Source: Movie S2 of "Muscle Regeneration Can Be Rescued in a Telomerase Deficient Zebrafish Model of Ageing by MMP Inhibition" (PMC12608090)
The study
The authors use telomerase-deficient (tert mutant) zebrafish larvae as a model of accelerated ageing. They injure trunk muscle with a sharpened tungsten needle and film how muscle stem cells respond in the living, anaesthetised, agarose-mounted animal.

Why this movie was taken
It is the representative tert mutant recording, to be compared with a wild-type one (Movie S1). The larva carries the pax7a:egfp transgene, which marks muscle stem cells and cells derived from them; GFP is shown in white on black. Single panel: a maximum-intensity projection of a confocal z-stack, drift-corrected and manually cropped, here to a slanted four-sided area of muscle. The injury site is not marked. The printed clock gives hours:minutes post injury (hpi), from 06:40 to 25:25 over 46 frames, about 25 min per frame (the methods state 15 min). Scale bar 50 µm.

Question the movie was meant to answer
How do pax7a:egfp cells in injured muscle of a tert mutant behave over the first day after injury, in position, movement, shape and number?

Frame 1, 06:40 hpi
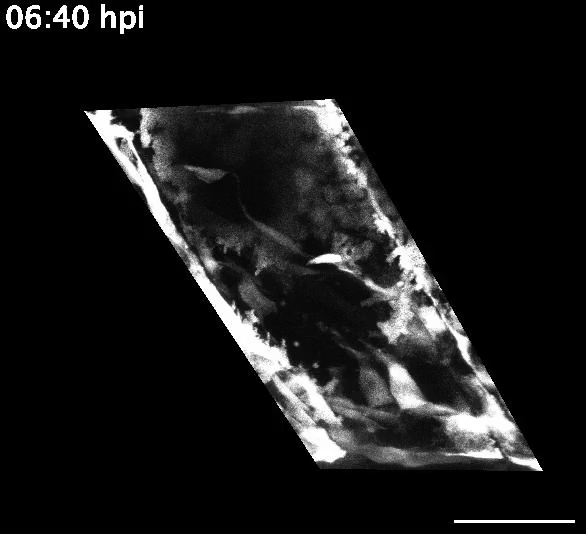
The block of muscle filmed here is part of one myotome, where fibres span between two slanting connective-tissue partitions, the myosepta. Muscle stem cells normally rest along these borders and between fibres. In other zebrafish studies, injury makes them leave the niche, migrate into the damage, divide, and differentiate and fuse into new fibres. GFP reports pax7a promoter activity but persists in progeny, so brightness alone does not show stemness. Without telomerase, short telomeres could limit division directly, or alter the response through inflammation or a changed niche; this recording can show the cells' behaviour but not separate those causes.

At 06:40 hpi most labelled material still lines the two myosepta and one end of the block, while only a few cells occupy the interior. Some of these already look responsive: a bright, compact spindle-shaped cell lies mid-myotome, another draws out a long thin process, and two broader cells near the densely labelled end point tapered processes into a dark, nearly cell-free area. That area is probably the wound, though intact unlabelled fibres would also look dark. The broad, jagged-edged sheets are probably xanthophores, pigment cells that also express pax7a reporters and overlie muscle in this projection. Whether any cell is migrating cannot yet be judged.

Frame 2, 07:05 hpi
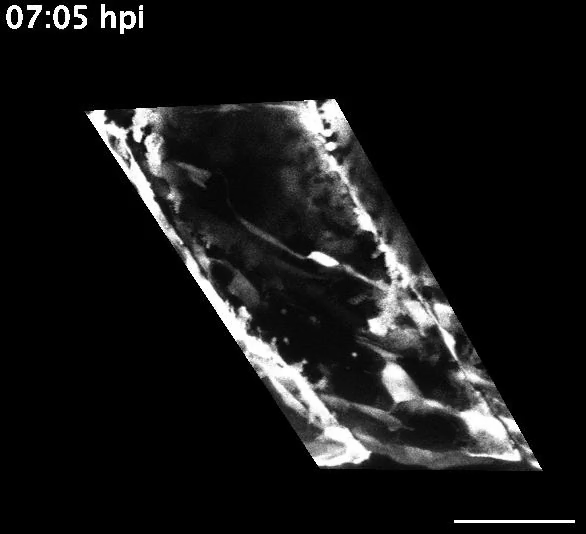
The labelled cells are reshaping within their positions more than travelling. The bright mid-myotome cell has gone from a thin crescent to a plumper body with a tapered end on each side, now in line with a thin strand running to the nearby myoseptum and with the long process on its other side. It is probably stretched along a fibre surface, though whether the strands belong to it or to neighbours is unresolved. The block has shifted unevenly within the crop, the nearby myoseptum by about 5 µm and the opposite one by less, exposing cells beyond the nearer border. The cell ends only 2–3 µm closer to that border, and because the border itself came inward this is not evidence of migration.

At the densely labelled end, the brighter broad cell persists but its tip is blunter, suggesting it has partly withdrawn its process. Its dimmer neighbour is no longer visible; it may have moved, left the imaged depth or died. No division is seen, and the presumed wound remains almost free of labelled cells, apart from small dots that may be cell fragments.

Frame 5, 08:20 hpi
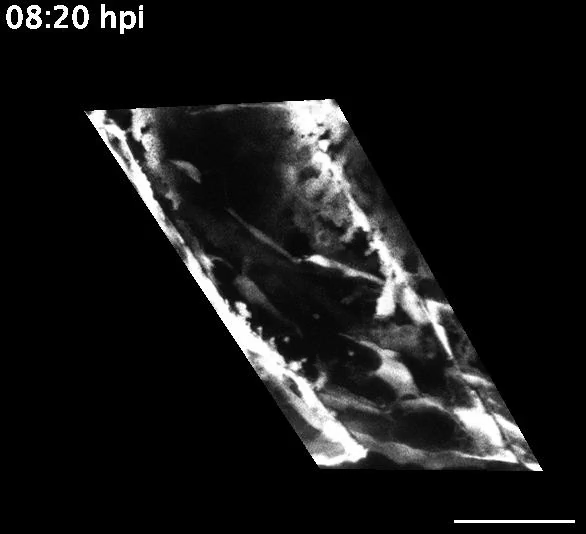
Labelled cells are now polarising along the fibre direction, with three sending cytoplasm into long processes while staying roughly in place. The mid-myotome cell has drawn out from a compact body of about 13 µm into a spindle of roughly 35 µm reaching the nearby myoseptum. As its body thinned, the strand on that side thickened and brightened, so that strand is probably its own. The fine far end of the opposite process has faded or retracted.

Across the block, a dim cell beside the other myoseptum, blunt at 07:05, has grown a thin process into the presumed wound. The broad cell near the densely labelled end again tapers toward that area, so its earlier blunting was at most temporary. Such extension could be early migration or probing along fibres or their remnants.

A lobed mass at the myoseptum, possibly part of a xanthophore, shortened abruptly after 07:55. No division is visible.

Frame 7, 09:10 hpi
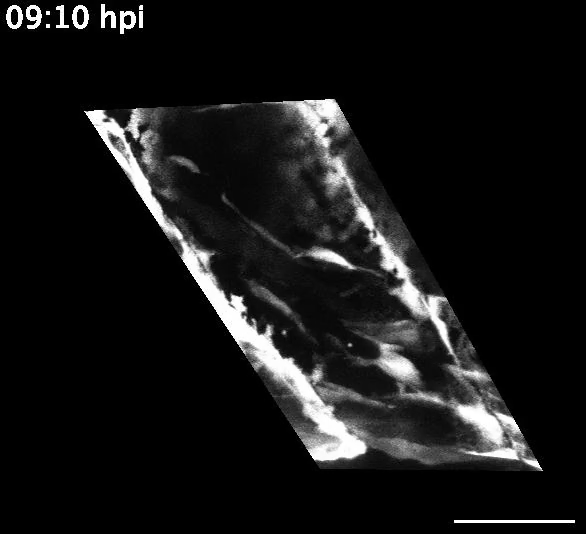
One labelled cell now shows the first real sign of migration. The dim cell beside the opposite myoseptum has slimmed, lost the short extension at its rear by 08:45, and shifted roughly 5–10 µm toward the presumed wound; front and rear moved the same way, unlike simple elongation. Advancing a leading process and drawing up the rear is probably how it crawls along fibres or their remnants.

The mid-myotome cell has instead gathered its cytoplasm into a thicker body slightly nearer its myoseptum, leaving only a thin strand toward that border, so its earlier stretching was partly reversible. The dimmer strand on its other side has its own thickened middle, hinting at a second cell.

Near the densely labelled end, the bright broad cell has become more compact. A separate hazy cell beside the nearby myoseptum tapers more clearly toward the wound; it is not the dim neighbour lost from view by 07:05, which has not reappeared. The lobed mass at the myoseptum has disappeared, though the neighbouring sheet also blurred, so a focus change may contribute. No division is visible.

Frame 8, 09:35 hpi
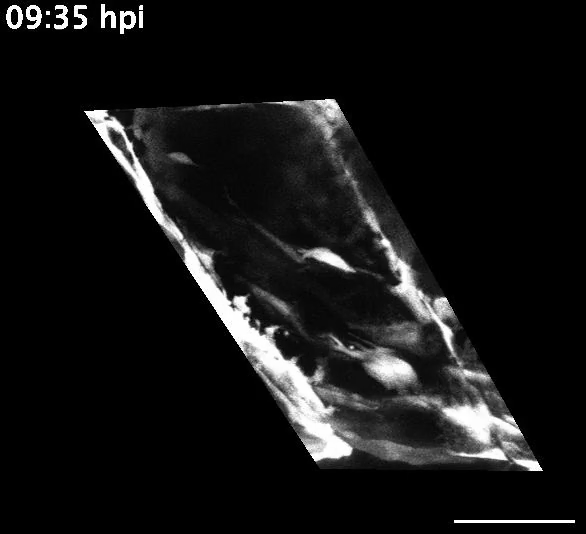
The broad cell near the densely labelled end is now the most active, gathering its body while reaching into the presumed wound. Its body has rounded to about 20 by 12 µm, and both its side lobe and its short bridge to the strand behind it are gone. On the wound side, a faint process has become a brighter, forked one with fine parallel threads. This is probably a cell loosening side contacts and exploring along fibres or their remnants. Its body shifted only about 3 µm, and a neighbouring bright mass shifted in a similar direction, so migration is unproven. Rounding can precede division, but the cell remains single and keeps its processes.

The mid-myotome cell holds its position, with a slightly plumper body. The dim cell beside the opposite myoseptum has not clearly advanced, so its earlier step has not yet become sustained migration. Hazy patches beside the myosepta faded together, suggesting a change in sampled depth, which may also have brightened the forked process.

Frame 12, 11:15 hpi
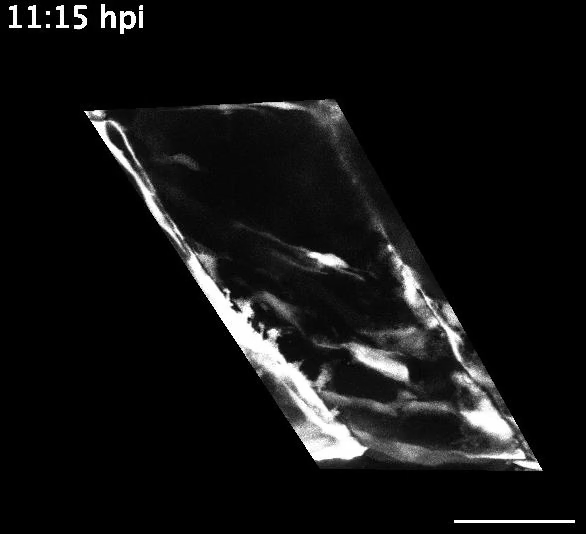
The broad cell near the densely labelled end has polarised along the fibre direction rather than dividing, so its rounding at 09:35 was a temporary gathering of cytoplasm. By 10:25 its body was stretching toward the presumed wound, and it is now a dense spindle about 28 by 8 µm with a blunt rear. Its forked front has resolved into one thin process that appears to meet the strand from the dim cell across the block, though the projection cannot show whether they touch. The body's centre moved only about 5 µm, so this is mainly reshaping, perhaps guided by surviving fibres or their matrix.

The mid-myotome cell stays put but loosens its link with the nearby myoseptum: its thin strand became two short prongs that no longer visibly reach the border. A parallel strand now separates from its body, either a branch or an overlapping second cell. The dim cell has not advanced. No division is visible, and few labelled cells occupy the wound. Fading along part of the myoseptum may reflect sampled depth.

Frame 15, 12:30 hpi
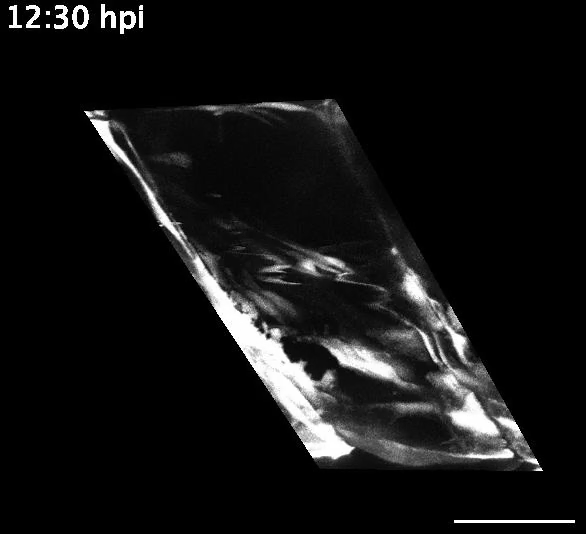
The broad cell near the densely labelled end is remodelling both ends without clearly migrating. Its blunt rear tapered by 11:40 and by 12:05 had become a tail, stretching the cell to roughly 40 µm, while its thin wound-facing process faded and no longer visibly met the strand from the dim cell. That apparent contact was therefore not maintained. The strand behind the broad cell broke up, and one segment bent toward the new tail; renewed contact is possible, but overlap in depth could look the same.

The mid-myotome cell stays in place as its parallel strand shortens, brightens and appears to join the body, favouring a branch over a second cell. Its two prongs toward the nearby myoseptum became a single process.

At 12:30, repeated spindles, zigzag strands and a doubled myoseptum appear together, most likely because the larva or its muscle moved during the scan, so they are not evidence of division, branching or new cells. No division is visible before this.

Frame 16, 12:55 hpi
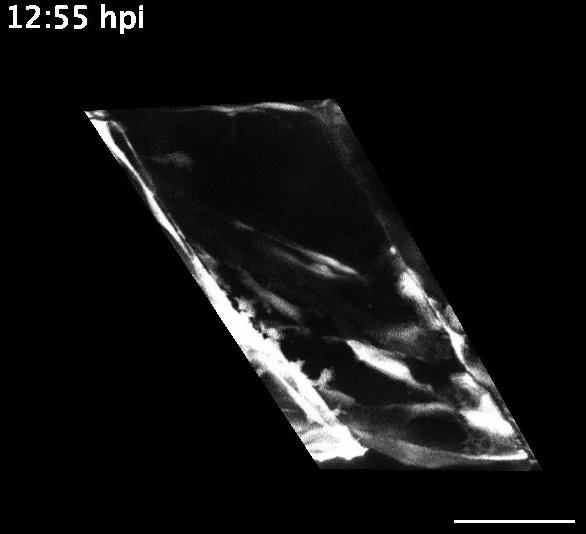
The muscle has settled, and the labelled cells reappear in much the same places, so they were still anchored or confined within the myotome. The extra spindles, zigzags and second myoseptum are gone, confirming that movement during the scan produced them.

The mid-myotome cell now resolves into two slender, parallel spindles lying along the fibre direction, the brighter one drawn into a long thin process away from the nearby myoseptum. Because a dark gap separates them along much of their length, the earlier preference for a branch over a second cell is weakened. The parallel strand has been present since 11:15, so this is not evidence of a new division. Neither spindle visibly reaches the nearby border.

The broad cell remains a single spindle with its tail, still about 40 µm long. Only a faint stub points into the presumed wound, short of the dim cell's strand, so contact has not visibly re-formed. Neither cell has clearly advanced, and the wound remains sparsely populated.

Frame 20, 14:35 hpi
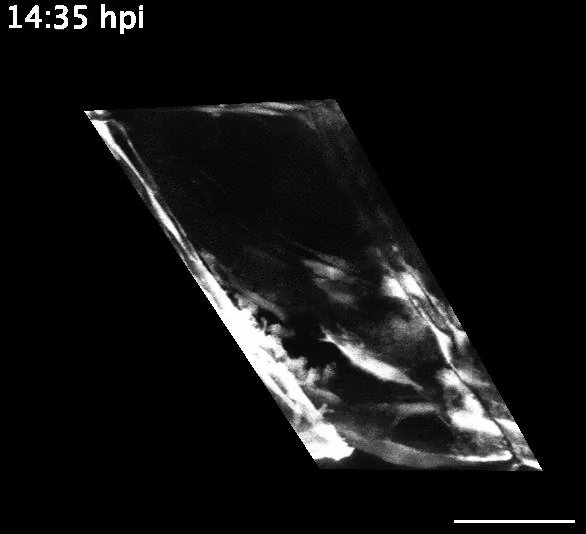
The broad cell is again sending its front into the presumed wound while its rear stays put relative to the muscle, so it is stretching rather than migrating. Its thin process gave way by 13:45 to a blunter, lobed front, which then drew into a forked tip with fine side threads. The cell is now nearly 50 µm long. Between 14:10 and 14:35 the nearby myoseptum and the whole cell moved together by about 7 µm toward the wound side, so the true extension is only a few micrometres in that step.

Mid-myotome, the parallel spindles separated clearly at 13:20, making two cells more likely than a branched one. By 13:45 the lower spindle had shortened, and a fainter piece lay beside it. That could be division, fragmentation or another cell entering the imaged depth; the unequal brightness and lack of visible rounding make division unproven. At 14:35 the pair becomes hazy patches as the myoseptum doubles, so movement or a depth change prevents tracing them.

The dim cell still has not advanced beyond the tissue shift.

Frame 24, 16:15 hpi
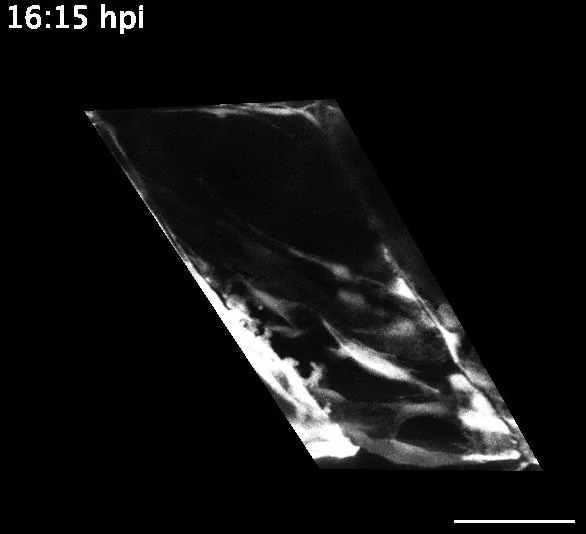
The broad cell has anchored itself lengthwise while branching at its wound-facing end, still stretching more than migrating. With the muscle settled again from 15:00, its front tapered into one long process while its lower corner put out a faint lobe from 15:00 to 15:50; by 16:15 that corner had sharpened into a second, shorter prong. The fork seen at 14:35 could have been partly movement; this one is in sharp frames. The tail also lengthened, giving nearly 60 µm end to end, although tissue shift accounts for some of its displacement. It is probably probing along surviving fibres or matrix without releasing its rear.

The dim cell has widened into a wedge aimed at this front, leaving a gap of only several micrometres, but contact is not visible.

Mid-myotome, the upper spindle thins and again appears linked to the cell at the nearby myoseptum. Below it, a separate oval body persists unchanged throughout, which favours a second cell over a transient fragment, though its origin remains unknown. No division is visible, and the wound stays sparsely populated.

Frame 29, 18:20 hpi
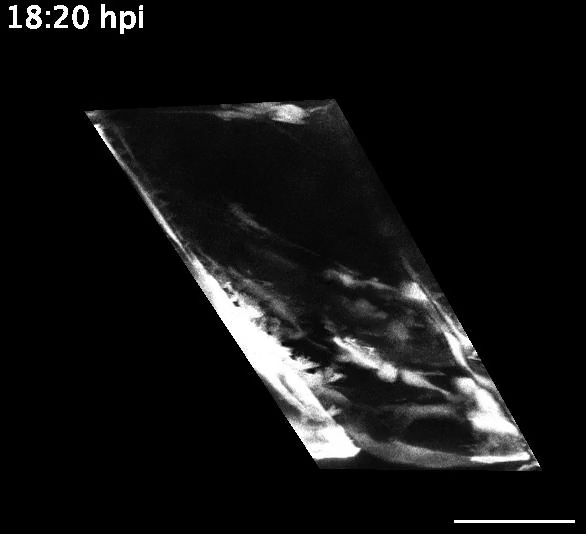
Two labelled cells gather up and show clefts at the same time, the first convincing candidates for division in this recording. The broad cell's body thickened from 16:40; its second prong was gone by 17:05, and by 17:30 it had withdrawn nearly all of both processes into a plump oval about 35 µm long. At 17:55 dark clefts split it into three bodies in line, a compact one about 8 µm across between two that again tapered outward. Gathering cytoplasm before cleavage and re-extending afterwards fits mitosis along the fibre axis. One division gives only two daughters, so the middle body may be a lobe, an overlapping cell or a fragment. Death by fragmentation seems less likely, because the outer bodies stay bright and regrow processes. All three persist at 18:20, when jagged edges indicate movement during the scan.

The dim cell follows the same sequence. By 17:30 it had withdrawn its rear and become shorter and brighter; at 17:55 it is long again, with one dark line crossing it. The lines in both cells slant across otherwise sharp structures, so scan movement is an unlikely cause. The blur at 18:20 leaves its division probable but unconfirmed.

The upper mid-myotome spindle shortened its process and became blunt, still linked to the myoseptal cell. The wound gains bodies locally, but no cell has clearly migrated into it.

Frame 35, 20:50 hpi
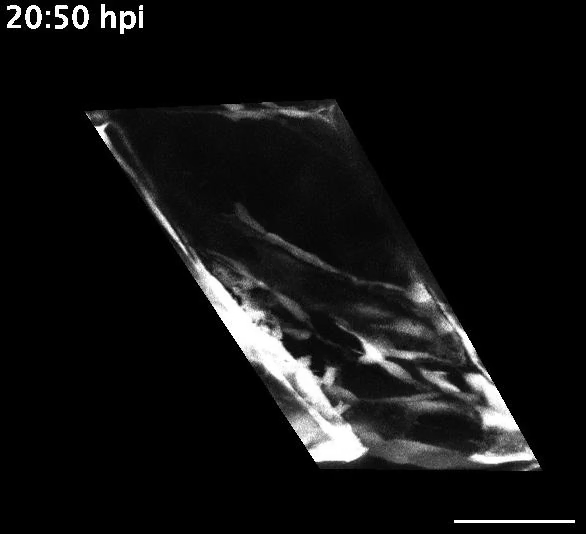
Two divisions are now supported, because both clefts outlast the movement at 18:20 and their daughters resume polarised shapes. In the broad cell, a narrow gap divides the daughters from 18:45 through 19:10. The compact middle body stays with the wound-facing daughter as a bulge and then merges into its outline, which favours a lobe of that daughter, though an overlapping cell is not excluded. The wound-facing daughter then sent its rear alongside its sister, whose near end shifted about 8 µm toward the myoseptum.

The dim cell also becomes two spindles end to end. By 19:10 the signal between them has dropped to well under half that of either body, and a narrow waist remains through 20:50. Since cytoplasm had been withdrawn from the rear position before cleavage, a new daughter there is more likely than a neighbour uncovered, but a fine link may persist.

By 20:50 the broad cell's wound-facing daughter is star-shaped, with fine processes appearing to meet a strand from the dim pair and two rearward arms, one possibly an overlapping cell. It is probably exploring several surfaces, perhaps before aligning with neighbours; fusion is not visible.

The upper mid-myotome spindle flattens its bulge into a strand spanning about 75 µm, while its far end thickens. Cytoplasm is probably spreading along a fibre, though two end-to-end cells could look alike.

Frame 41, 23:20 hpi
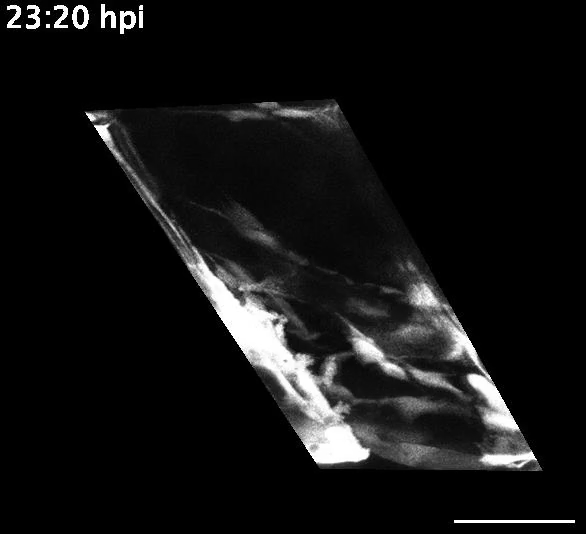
The daughters of the divided broad cell now settle into line along the fibre direction, trading exploration for a simpler polarity. The wound-facing daughter kept its star shape at 21:15, then by 22:05 had lost the upper rearward arm and most of its fine processes, becoming a wedge and then a spindle with one main point. Its body stays in place, so this is repolarisation rather than migration. Its apparent link to the dim pair's strand is lost, while a fine bridge to a rod-like labelled body beside the opposite myoseptum becomes clearer by 22:55. Such alignment could precede differentiation or fusion, but the sisters remain distinguishable. A new constriction at 23:20 does not establish another division, because doubled myosepta suggest movement.

Beside the opposite myoseptum, intensely labelled knobby material spreads into the interior, roughly doubling its area there between 20:50 and 23:20 while that border stays put. From 22:05 it overlies the rear member of the dim pair, which can no longer be followed separately. Xanthophore processes or myogenic cells leaving the border could produce this, and a depth change may contribute.

The upper mid-myotome strand thins toward its nearby myoseptum while its far end thickens and forks, sending a fine process toward the opposite border. Its cytoplasm is therefore probably concentrating at the far end, not spreading evenly as I suggested. The beaded breaks at 23:20 may also be movement. The rest of the myotome interior remains sparsely populated.

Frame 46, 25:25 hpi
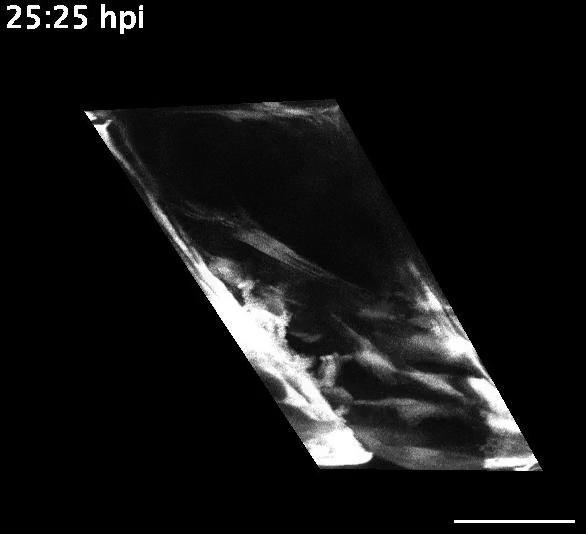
The last interval brings polarity and contact changes, but still no sustained migration or new division. The wound-facing daughter of the broad cell is a nearly continuous wedge at 24:10, so its constriction at 23:20 is not evidence of another division; a faint lobe still lies along its lower side, perhaps an overlapping cell. It keeps one main point into the wound and dims strongly after 24:10 while its sister does not, so general bleaching is not the explanation; a local depth change, spreading or loss of GFP could be. A narrow neck still marks the sisters' boundary, and fusion is not shown.

The upper mid-myotome strand breaks from the nearby myoseptum by 24:10, leaving a short remnant there. Over the same frames the spindle's body shifts toward that border by up to about 8 µm, then falls back, ending roughly 5 µm nearer. Its cytoplasm has probably been redistributed along a fibre as the link failed, although parallel streaks suggest some movement.

The remaining dim cell is reduced to a small sliver by 23:45 as the bright material beside the opposite myoseptum spreads over its position. It is probably covered at least in part, though withdrawal or a depth change is also possible. That material is most extensive from 23:45 to 24:35, when its edge is jagged from movement, and is smaller at 25:25.

Thus, in this mutant larva, pax7a:egfp cells mostly remodel in place, with one well-supported and one probable division and a sparsely populated interior. Whether that is abnormal requires the wild-type movie.

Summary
In this tert mutant larva, pax7a:egfp cells respond to injury mainly by polarising along the muscle fibres and remodelling in place. At 06:40 most labelled cells and pigment-like material line the myosepta, with a few cells inside the myotome. From 08:20 to 16:15 the interior cells repeatedly extend and withdraw processes, probably probing fibres or surviving matrix; a dim cell takes one short step by 09:10 that it does not sustain. The broad cell beside the presumed wound stretches to nearly 60 µm by 16:15, withdraws its processes by 17:30, and shows clefts at 17:55. Two daughters, resolved by 18:45–19:10, then extend again and line up along the fibre axis. The dim cell rounds and is crossed by a cleft in the same frames, and two end-to-end spindles are resolved by 19:10, so it probably divides too. The mid-myotome cells become slender parallel spindles, and one detaches from its myoseptum by 24:10. From about 21:40 bright knobby material spreads inward from the opposite myoseptum. GFP persists in progeny, so these shapes do not tell stem cells from differentiating ones. Movement at 12:30, 14:35, 18:20, 23:20 and 24:35 produced false doublings or jagged edges.

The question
The movie answers partly. Shape is clearest: interior cells become elongated, process-bearing spindles (06:40, 12:55, 16:15, 25:25). Movement is mostly local. However, the final mid-myotome spindle lies about 25 µm from the bright body at 06:40; because a second strand already lay there, redistribution, migration and mistaken identity remain possible. The broad cell's lineage also ends somewhat nearer the presumed wound, partly through tissue shift. Number rises by one well-supported and one probable division (both 17:30–19:10), but changing depth and crowded borders prevent a total count. Much of the interior stays sparse. In the wild-type recording, Movie S1, labelled cells fill the injured end more densely from the start and form long, smooth bands along the fibre axis by about 22 hours; no such bands form here. One larva of each genotype, with no marked wound, cannot show that telomerase loss causes this. Process extension and withdrawal, and division, are also known for pax7a:GFP cells in wild-type wounds (PMC4920144), so neither is specific to the mutant.

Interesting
1. Both dividing cells first withdrew their long processes, cleaved in the same 25-minute frame, and left daughters in line along the fibre axis. Fibres or matrix may orient division, and a shared injury signal may time it, though two cells could coincide by chance. The broad cell's division is fairly certain, the dim cell's probable, and the guidance and timing speculative. Nuclear and membrane markers, with laminin disrupted, would test the orientation.

2. Processes of separate cells appeared to meet and part (11:15–12:05, 20:50–23:20). This could be contact sensing before alignment or fusion, but overlap in depth is equally possible, so confidence is low. Mosaic two-colour membrane labelling with faster, finer z-stacks would resolve contacts.

3. Hazy, jagged sheets faded from the upper myotome between 08:20 and 10:50, while labelled material bulged inward from the opposite myoseptum, most strongly from 23:45 to 24:35. Pigment cells may be retracting or rearranging, or muscle progeny accumulating at that border. The change is visible, but its cause is uncertain because sampled depth varied. A xanthophore marker, or xanthophore-deficient larvae, with the original z-stacks would separate these.

